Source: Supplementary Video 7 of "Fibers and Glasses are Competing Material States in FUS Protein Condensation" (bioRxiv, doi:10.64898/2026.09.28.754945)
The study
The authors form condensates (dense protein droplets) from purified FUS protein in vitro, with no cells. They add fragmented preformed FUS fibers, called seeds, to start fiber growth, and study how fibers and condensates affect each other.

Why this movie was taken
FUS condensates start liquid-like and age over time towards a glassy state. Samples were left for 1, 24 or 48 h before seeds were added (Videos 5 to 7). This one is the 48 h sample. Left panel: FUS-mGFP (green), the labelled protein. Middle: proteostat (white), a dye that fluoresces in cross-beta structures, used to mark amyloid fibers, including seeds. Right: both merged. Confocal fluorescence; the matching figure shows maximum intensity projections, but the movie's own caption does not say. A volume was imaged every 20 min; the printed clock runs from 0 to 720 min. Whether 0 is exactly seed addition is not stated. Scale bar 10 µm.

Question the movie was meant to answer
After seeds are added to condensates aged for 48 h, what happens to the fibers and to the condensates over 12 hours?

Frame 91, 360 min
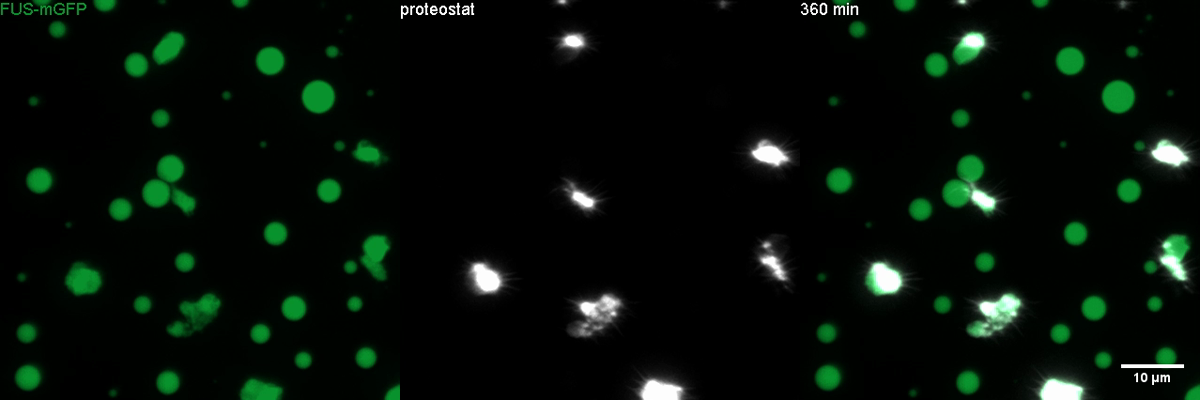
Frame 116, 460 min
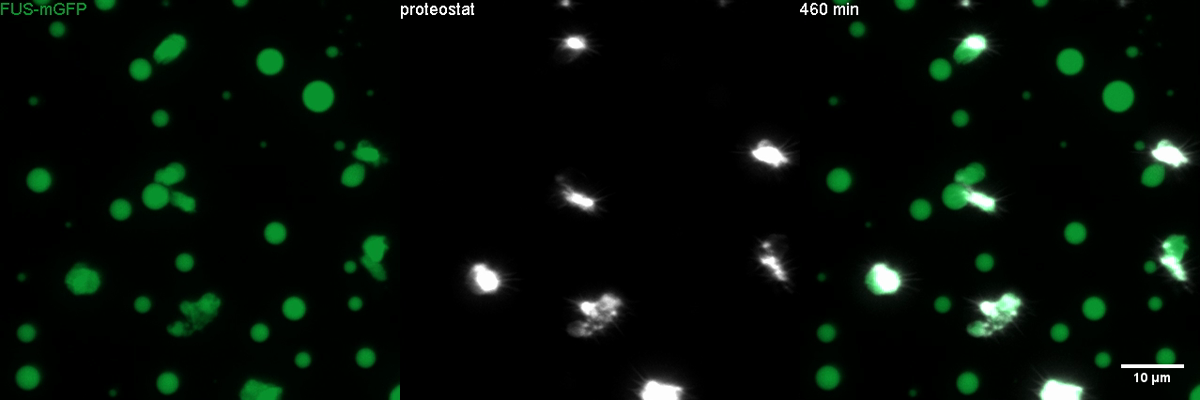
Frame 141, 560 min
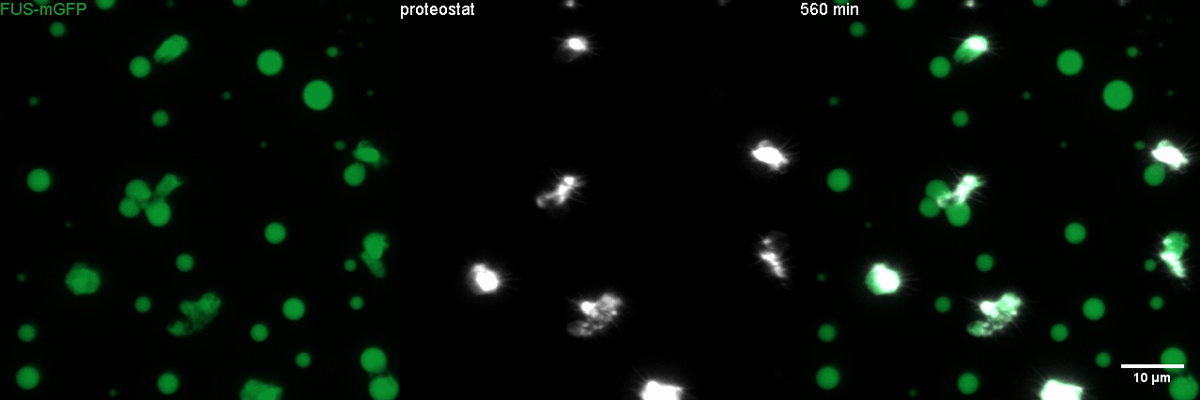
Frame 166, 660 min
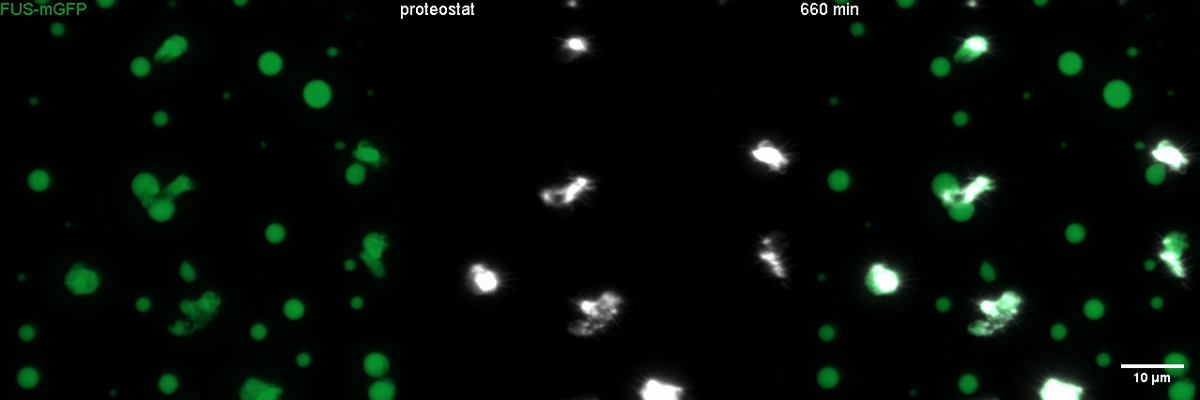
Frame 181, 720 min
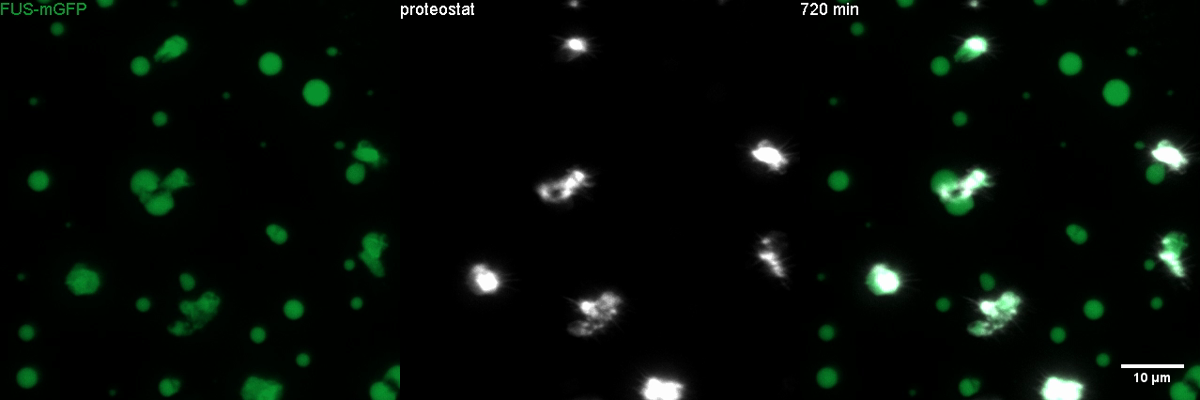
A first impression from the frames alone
A small bump or notch appears on a round condensate before larger movement or deformation and before detectable proteostat. Frames: the tethered condensate grows a side bulge at 380 min, is two-lobed by 420 min, and proteostat marks the bulge only from about 420 min. The upper-right condensate shows a slight bump or notch at 420 min and by 440 min has moved about 4 µm to the cluster. Right of center, a round drop has a dome-like lobe at 680 min and is two-lobed at 720 min, with no clear proteostat. Inference: these may be early stages of one event, such as a thin fiber landing on the surface or nucleating inside an aged drop and poking through it, below the dye detection limit. The late onset in seed-free drops would also fit new nucleation events. This makes a prediction: the drops notched at 680 to 720 min should next turn proteostat-positive or move.

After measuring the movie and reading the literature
Aged protein drops lose roundness without visible fibers
Late in this one movie, 3 of 15 dye-poor, two-day-old FUS drops became notched, two-lobed or teardrop-shaped, two of them with no protein gained and no new amyloid dye, but none of the four drops named by the first reader showed the full proposed order of bump, then movement, then dye.

What is untested comes first: no fiber is shown in or on the two drops notched at 680 min, there is no unseeded movie, and the movie stops before the first reader's prediction could be judged beyond 40 min. The full sequence, bump, then movement, then dye, is seen in 0 of the 4 named drops.

FUS drops left for 48 h are expected to be glassy, passive spheres that slowly shrink. Most do just that. At 680 min, 3 of 15 dye-poor drops are clearly non-round. The clearest is isolated, right of center: round to 660, notched at 680, two-lobed with a dim seam at 700-720. Its GFP relative to a control drop is unchanged, so no second drop joined it. Its proteostat stays at 1-2 grey levels and visible dye is 12 µm away. The bottom-edge drop notches in the same interval, but dye is 2-3 µm away and a stained object arrives beside it one time point earlier. Neither turned dye-positive or travelled by 720.

The tethered drop had moved, and thin stained spines had reached it, before its 380-min bulge. The drop below the upper-right cluster has only a slight bump at 420 together with a 0.35 µm shift, then moves 4 µm as a teardrop by 440. A third, unnamed drop bends and shifts together at 620. Another 'bump', at 340, is probably motion smear.

The teardrop falls from aspect 1.45 to 1.17 in 40 min, so that drop still yields. Lasting lobes would then need a sustained force or internal structure; this is inference from one drop.

In Video 3, 5 of 5 followed drops become faceted or lobed as fibers grow, one of them about 10 min before a fiber is visible at it; that movie has no dye channel. Video 5 has one angular drop among fibers. Video 6 has none, which counts against a general effect.

Pulling or indentation by fibers, some too faint to see, is my leading account (about 45% for the set, 30% for the isolated drop). Skin buckling and dark bodies remain open; one drop carries dark spots at 0 min that vanish by 40 min without dye.

The paper reports directed motion, selects against 'deformation from fiber growth', and marks the two-lobed drop as a maintained condensate without comment. Left as new: dye-free lobing in 2 drops of one movie (1 of them far from dye), not described in the passages I read. The shape change is seen; its cause is not.

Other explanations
Buckling or fracture of a stiff skin or gelled drop as it shrinks (about 20%; about 35% for A). For: drops lose roughly 30% of radius, onset is sudden and late, GFP is conserved, seams look like clefts. Against: 12 of 15 similar drops stay round, and F yields and rounds up. Untested.
Dark body, vacuole or debris (about 15%). For: a drop at x=133, y=72 has dark spots at 0 min and an edge nick at 20 min, is clean by 40 min and shows no dye; an object arrives beside B before its notch. Against: nothing is seen near A, but the background is clipped.
Attachment of a second small drop (about 3%). Against: GFP of A and B stays on the control trend.
Projection smear (about 4% for A, B, C, F; likely for the 340-min drop). Against: shapes persist over 3 or more volumes.
Remainder: different causes in different drops, with no common sequence; compatible with every count above.

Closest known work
Source preprint 10.64898/2026.09.28.754945 (main text read): nearest. Same sample; reports drop motion and names deformation from fiber growth. What is left: dye-free lobing of A, 12 µm from visible dye, and of B.
PMC11288893 (opened, passages only): aging FUS droplets form solid beta-sheet at their surface, relevant to a skin; no notching in the passages seen.
PMC10697960 (opened, passages only): TDP-43/alpha-synuclein droplets and fibrils; no matching event in the passages seen.
Abstract openings only: PMC10539382 (oil droplets in fibrillar networks), PMC11082165 (condensates swim toward dissolution), PMC8924231 (maturation and coalescence set aged condensate shape). None was tested in detail.

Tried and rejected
Stage drift: rejected. Attachment or coalescence: rejected for A and B by conserved GFP. Projection smear: accepted for the 340-min drop, rejected for A, B, C, F. The whole field dims at 700 min, so GFP was compared as a ratio to a control drop. Hidden dye in A: nothing above the earlier floor, while the same channel shows thin spines elsewhere. Notching as a general product of aging: not seen in Video 6, with a slightly different threshold. First reader's order of events: fails in the tethered drop and is incomplete in the others. Limits: compressed, display-clipped movies, 20-min sampling, few events, no unseeded control.

